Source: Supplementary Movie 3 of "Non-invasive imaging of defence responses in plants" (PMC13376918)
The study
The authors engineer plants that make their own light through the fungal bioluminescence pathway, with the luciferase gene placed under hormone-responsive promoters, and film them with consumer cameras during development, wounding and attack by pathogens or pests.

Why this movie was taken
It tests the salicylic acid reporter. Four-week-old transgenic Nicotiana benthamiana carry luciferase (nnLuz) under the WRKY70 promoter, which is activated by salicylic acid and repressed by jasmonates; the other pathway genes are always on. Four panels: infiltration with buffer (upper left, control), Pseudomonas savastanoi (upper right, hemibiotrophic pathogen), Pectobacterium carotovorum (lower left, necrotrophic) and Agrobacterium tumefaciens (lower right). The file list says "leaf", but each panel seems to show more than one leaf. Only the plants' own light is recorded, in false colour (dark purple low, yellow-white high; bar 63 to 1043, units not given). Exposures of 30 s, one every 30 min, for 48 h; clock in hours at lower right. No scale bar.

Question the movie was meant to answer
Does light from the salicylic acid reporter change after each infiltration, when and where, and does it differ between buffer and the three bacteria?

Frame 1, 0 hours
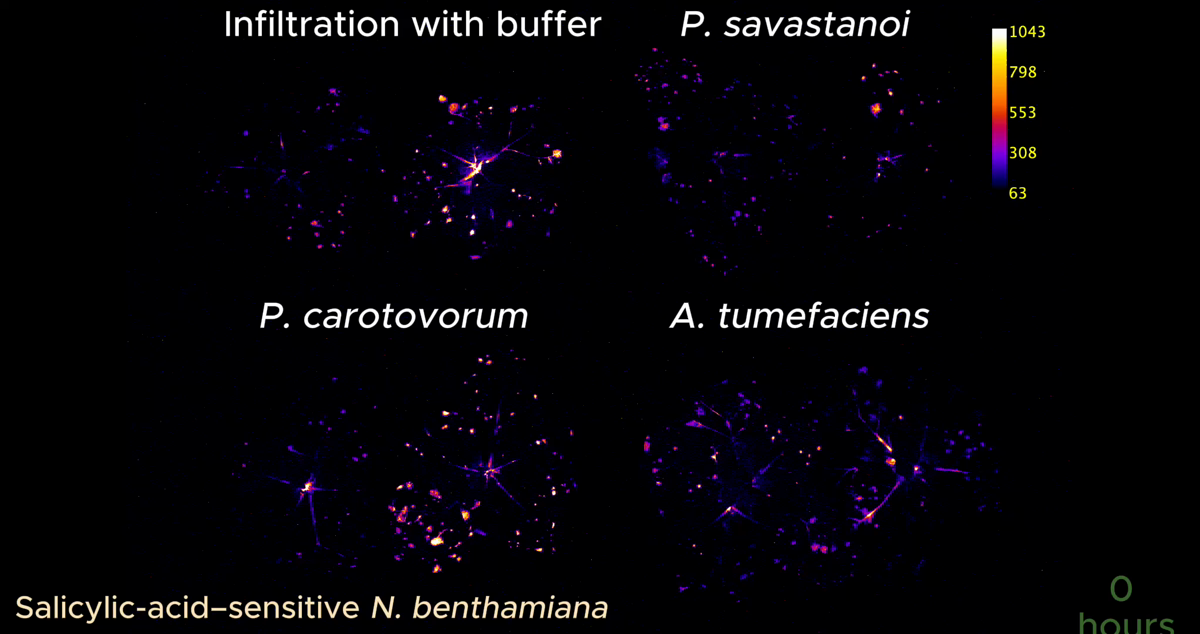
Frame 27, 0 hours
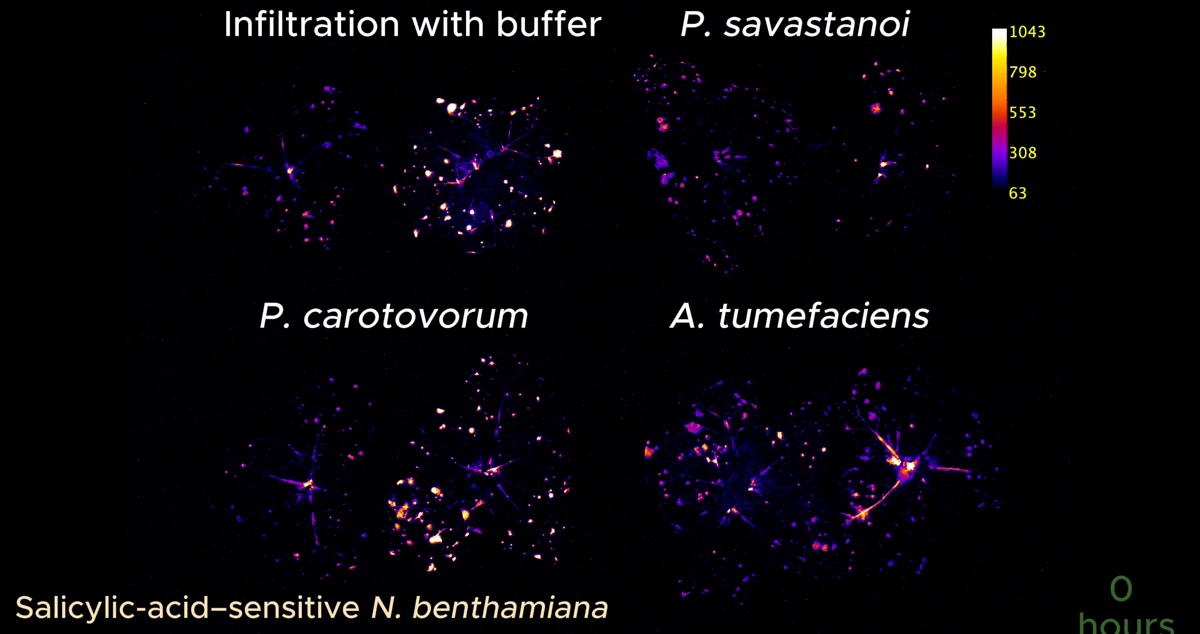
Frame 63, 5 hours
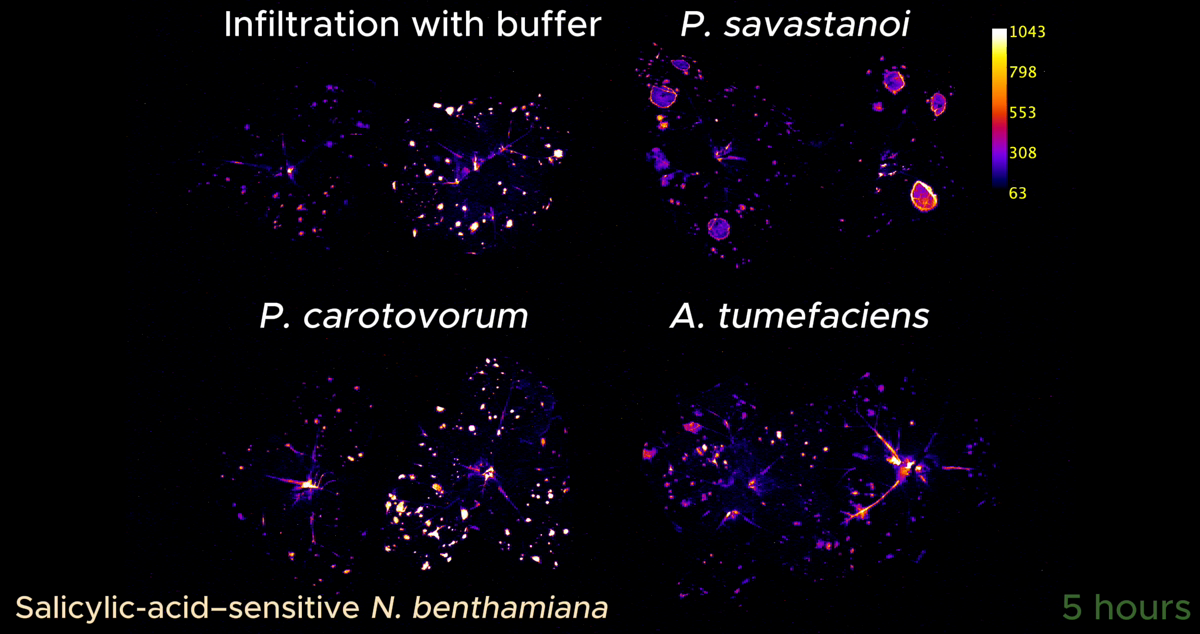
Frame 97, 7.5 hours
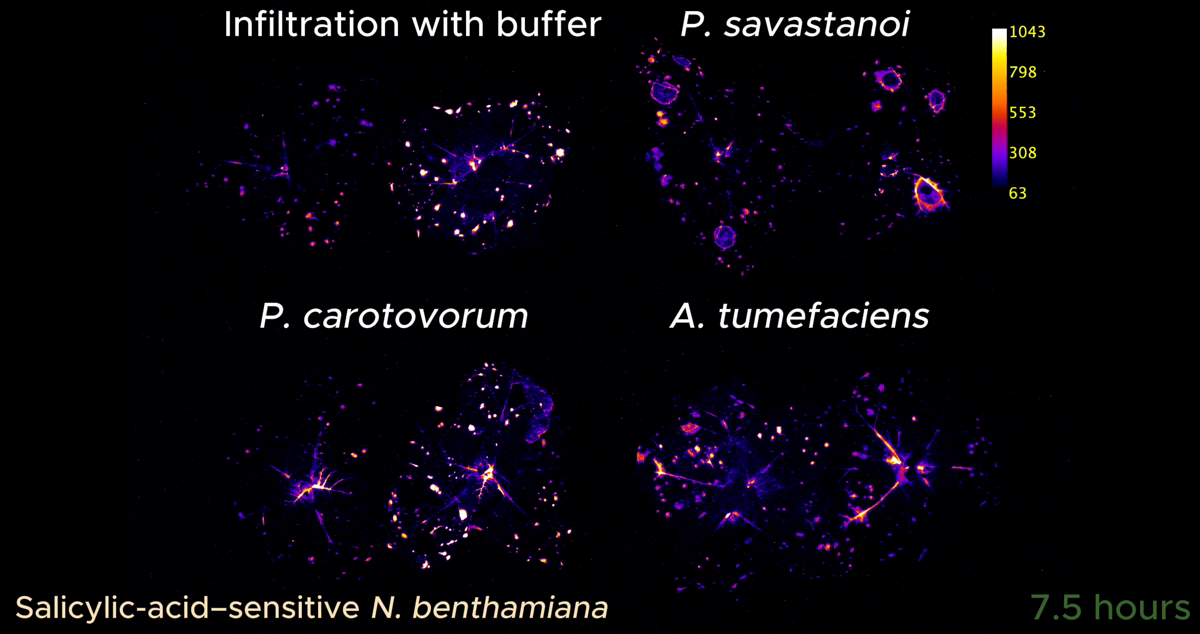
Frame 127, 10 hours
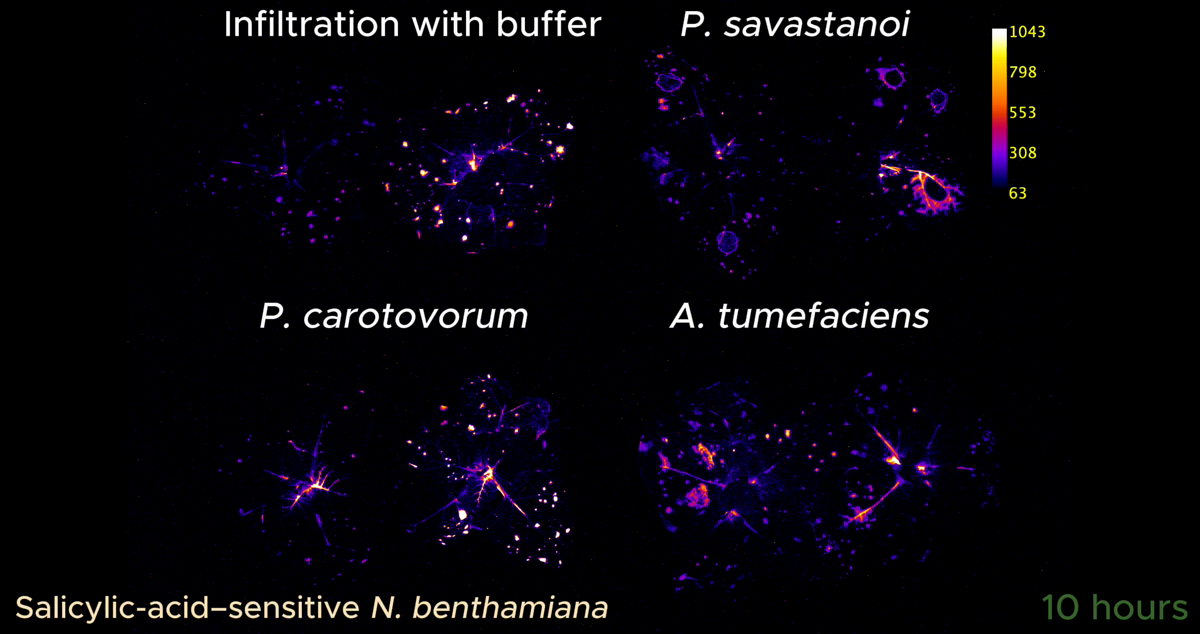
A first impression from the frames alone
A weak P. savastanoi zone appears as a ring first, fills in, then becomes a ring again. Seen: near frame 50 this patch is a glowing annulus with a darker middle. By frame 63 it is a filled disc with a brighter edge, and later it returns to an outline. The notes explain the late ring by core failure, which cannot easily explain a ring at onset followed by filling. Inference: induction may start at the border, where cells are better oxygenated or receive fewer bacteria and effectors, while a waterlogged centre lags. Alternatively, pressure or a vein boundary may concentrate the inoculum at the edge. The patch is small and weak, and frames between exposures may be interpolated.

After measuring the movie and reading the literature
Salicylic-acid glow often starts at the patch's edge
In 4 of 6 leaf patches infiltrated with Pseudomonas in one movie, the salicylic acid reporter lit up first at the patch border and then filled inward, while the other 2 patches lit from the inside or one side first; why is untested.

When P. savastanoi is infiltrated into leaves carrying the salicylic acid reporter, six patches begin to glow. The first reader saw one weak patch appear as a ring, fill, and become a ring again. That is really there. At frame 47 its border is at 193 and its core at 97, the border exceeding the core in all eight sectors; by frame 56 they are equal, and by frame 83 the rim leads again. The ring is present in several separate exposures, so the three-frame hold of the movie does not create it.

It is not a rule. Four of six patches start at the border (A and E clearly, B modestly, C small), and two start inside or from one side. The two exceptions have the earliest and brightest cores, but brightness does not sort the patches cleanly: E's rim finally exceeds D's. In B a pixel-by-pixel test of onset against depth finds nothing.

The cause is untested. The check that mattered most, the constitutive reporter during its early rise, I looked at only by eye; some of its zones have uneven, outlined edges at frames 16-23, so an early edge effect on light itself is not excluded. What I did measure comes later: at frame 50, 4 of 6 sampled p35S zones have a brighter centre inside a darker annulus, as in Supplementary Fig. 12. If the exposures are matched at 30 minutes, this is near the age of the ring and its rough opposite. The jasmonate reporter shows compact spots at infiltration sites, even with buffer, and jasmonates repress the WRKY70 promoter. I therefore favour a wounded middle that responds late, at only about 35%: it does not explain the two core-first patches or the A. tumefaciens zones, and it compares different plants. Uneven dose, edge concentration and border competence all remain open.

The clock needs care. Movie labels imply 15 minutes per exposure, the file list says 30, and Supplementary Fig. 14 gives matching images twice the movie time. Onset is probably near 7 h and the lag in patch A near 45 minutes.

The paper's figure of this experiment shows only patch F, which is core first, and skips the onset; the passages read do not describe the ring. The nearest work I opened is a review of SA rings bordering infected tissue with JA outside; its original report was unavailable. What may be new is the border-first filling, in four of six patches of one movie. Raw frames with syringe positions, profiled p35S onset and a JA-deficient line would decide.

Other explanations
1. More bacteria, effectors or waterlogging in the middle delays induction (first reader), about 25%. For: inward filling over 1-2 exposures in A. Against: p35S centres stay bright longest (4 of 6 sampled zones), so a lasting general oxygen or viability failure of the middle is unlikely; dose itself unmeasured; the two patches with the brightest cores are core first.
2. Inoculum or signal concentrated at the edge or vein boundaries, about 15%. For: some zones are angular with straight late rims. Against: A's ring is round and closed; D and F differ.
3. Border cells touching healthy tissue respond sooner, about 15%. For: early and late rims lie at nearly the same depth, 0-3 px in from the edge. Against: D and F.
4. Display, substrate or early edge artefact, about 10%. For: the p35S rise was not profiled, with some outlined zones by eye. Against: ring in several exposures, flat tissue outside, neighbouring patches in opposite order under the same display.

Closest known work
PMC13491305 (opened, passages) is the nearest: a review describing Betsuyaku et al. 2018 and Li et al. 2026, SA-marker (PR1) rings bordering infected or dying tissue with JA cells outside, in Arabidopsis ETI. Same: ring-shaped SA response with an SA/JA split. Left as new: within an infiltrated zone, border-first onset that fills before the late rim, in 4 of 6 patches.
PMC12066115 (opened, passages): separate SA and JA zones in Fusarium-colonised roots; no ring-then-fill in the passages.
PMC13530300 (opened, passages): spatial metabolomics of tobacco with P. syringae at 12-60 h; no border-first onset in the passages.
PMC6012717 (Betsuyaku 2018): tried, not available; its time course is unchecked and could contain the same sequence.
PMC6803544, PMC9100583: seen only in a search list, not opened.

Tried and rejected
Interpolation: rejected, exposures held for three frames. Leaf movement: patches registered frame by frame, A's ring still closed. Universal border-first rule: rejected, 2 of 6 go core first. Simple strength rule: not clean, E's late rim is brighter than D's. Early p35S annulus: not settled, the rise was not profiled. Automatic centring in p35S mislocated z1 and z4 and lost z2 and z3 at some frames (f53, f59), where they show no annulus or an unrelated profile; only f50 is counted. A. tumefaciens zones judged by eye only; the fixed crops cut or missed parts of them. One failed script was rerun.

